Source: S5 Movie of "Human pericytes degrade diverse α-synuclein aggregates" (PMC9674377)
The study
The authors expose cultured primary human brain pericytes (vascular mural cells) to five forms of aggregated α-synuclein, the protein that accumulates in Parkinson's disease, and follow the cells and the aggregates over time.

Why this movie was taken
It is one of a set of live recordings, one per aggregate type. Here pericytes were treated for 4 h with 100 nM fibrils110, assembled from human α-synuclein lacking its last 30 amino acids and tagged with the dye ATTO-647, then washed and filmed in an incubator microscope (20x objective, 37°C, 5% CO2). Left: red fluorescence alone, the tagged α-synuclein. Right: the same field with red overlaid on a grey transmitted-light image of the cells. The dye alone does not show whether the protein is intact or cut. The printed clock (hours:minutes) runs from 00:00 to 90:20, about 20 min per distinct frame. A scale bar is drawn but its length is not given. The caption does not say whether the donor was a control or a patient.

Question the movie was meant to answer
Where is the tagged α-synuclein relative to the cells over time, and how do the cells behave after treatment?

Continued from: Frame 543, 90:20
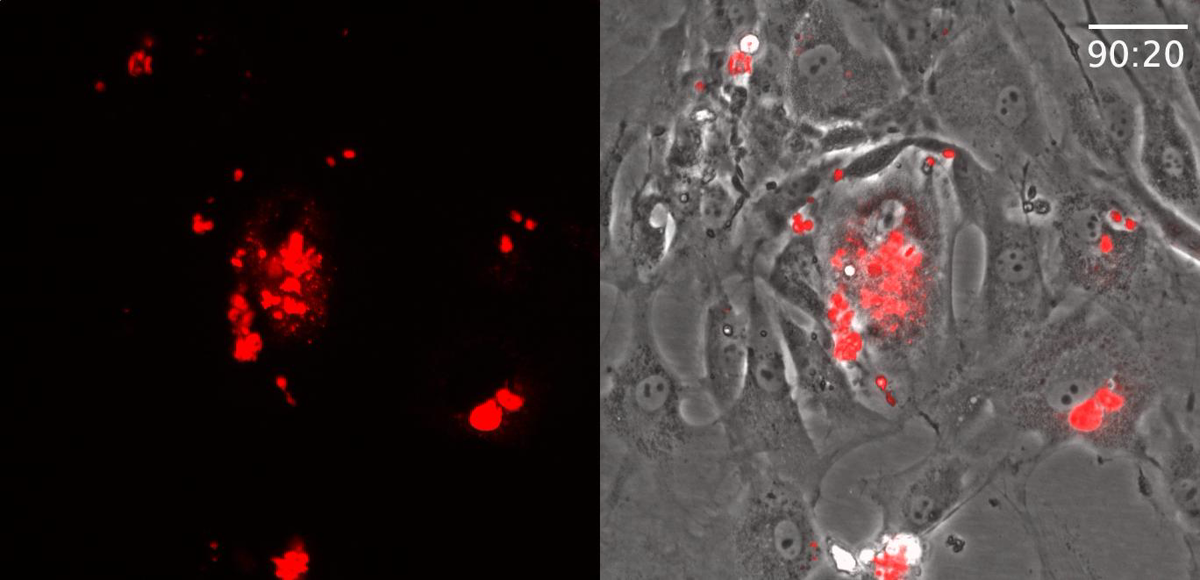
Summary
Brain pericytes can take up α-synuclein aggregates and degrade them in lysosomes [PMC9569325], and most of the α-synuclein here behaves like internal cargo. The large pericyte gathers scattered spots into a clump by 03:00. A second group in a slit between cytoplasmic edges is covered by 05:10 and doubles in signal by 06:00, probably on engulfment. Both sit beside the nucleus by 07:30, and fine puncta spread from about 05:00 to 22:40, probably by vesicle fission. Signal over this cell rises at least 2.5-fold between 11:20 and 22:40, far more than two isolated spots. From then on it alternates between packing and dispersal: a ring (30:30–32:00), crescent (40:00), band (48:00), spindle-shaped store (69:40), arc (74:00) and scattered granules (90:20). These shifts often follow spreading or retraction, as expected if tension and microtubule motors both position lysosomes. Other pericytes keep compact clumps, which can touch for hours and later separate (61:40–63:20). One loaded pericyte is stretched until nucleus and stores lie far apart, then draws together again (57:40–62:40). Pericytes divide repeatedly (probably 24:50, then 28:00, 28:30, 29:50, 42:10, 66:00, probably 85:40), some while carrying cargo. Most stay attached and motile; a few cells or fragments become refractile and break up.

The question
The movie answers it partly. Tagged α-synuclein is mostly cell-associated, gathered beside nuclei and moving with them (07:30–11:20, 38:40–46:00, 64:00–67:00, 90:20). Internalisation is likely, but projected images without membrane or lysosome markers cannot prove it: one spot inside the large cell's outline from 67:10 never moves with it, so it probably lies underneath. Cell behaviour is clearer: pericytes migrate, spread, contract, divide and mostly survive to 90:20. At least two dividing cells carry tagged spots (28:00, 29:50), so a load does not bar mitosis. One spot-carrying cell contracts at 51:00–54:00 and stays refractile to the end, but without untreated cells neither contraction nor death can be attributed to α-synuclein. Long retention is clear, but degradation is not: the signal saturates, loaded cells cross the field edge, and the dye may mark fragments. In the companion recording with fibrils91, cells hold fine puncta from the first frame and the signal dims by 71 h, so the coarse, lasting clumps may be particular to this aggregate.

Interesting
First, cargo may be left behind. A tagged spot shifts among neighbouring cells until about 53:00, then stays fixed to 90:20 while the large pericyte spreads over it. Two other fixed spots trace back, with the early drift of the field, to within the first five hours, so they need not have been released later. Confidence in release is low to moderate. Impermeant quenching of the dye, with membrane labelling, would show whether such spots are extracellular.

Second, one pericyte makes many fine puncta and brightens severalfold without new fibrils being added, while others hold compact clumps for days. Gathering of clumps explains part of the rise; dequenching as fibrils loosen is a guess for the rest. Cells may differ in lysosomal processing, or in dose. I am confident of the difference, not its cause. LAMP1 and cathepsin reporters, unsaturated imaging and antibodies to intact and cleaved α-synuclein, scored per cell, would separate these.

Third, a dense body accompanies the large pericyte's nucleus from 00:00. It is untagged until clumps surround it at 12:00–13:10, then weakly tagged from about 15:10 to 90:20. It may be an older phagosome or residual body that fused with α-synuclein compartments. Confidence is moderate for persistence, low for identity. Correlative electron microscopy and pH and LAMP1 markers would test this.

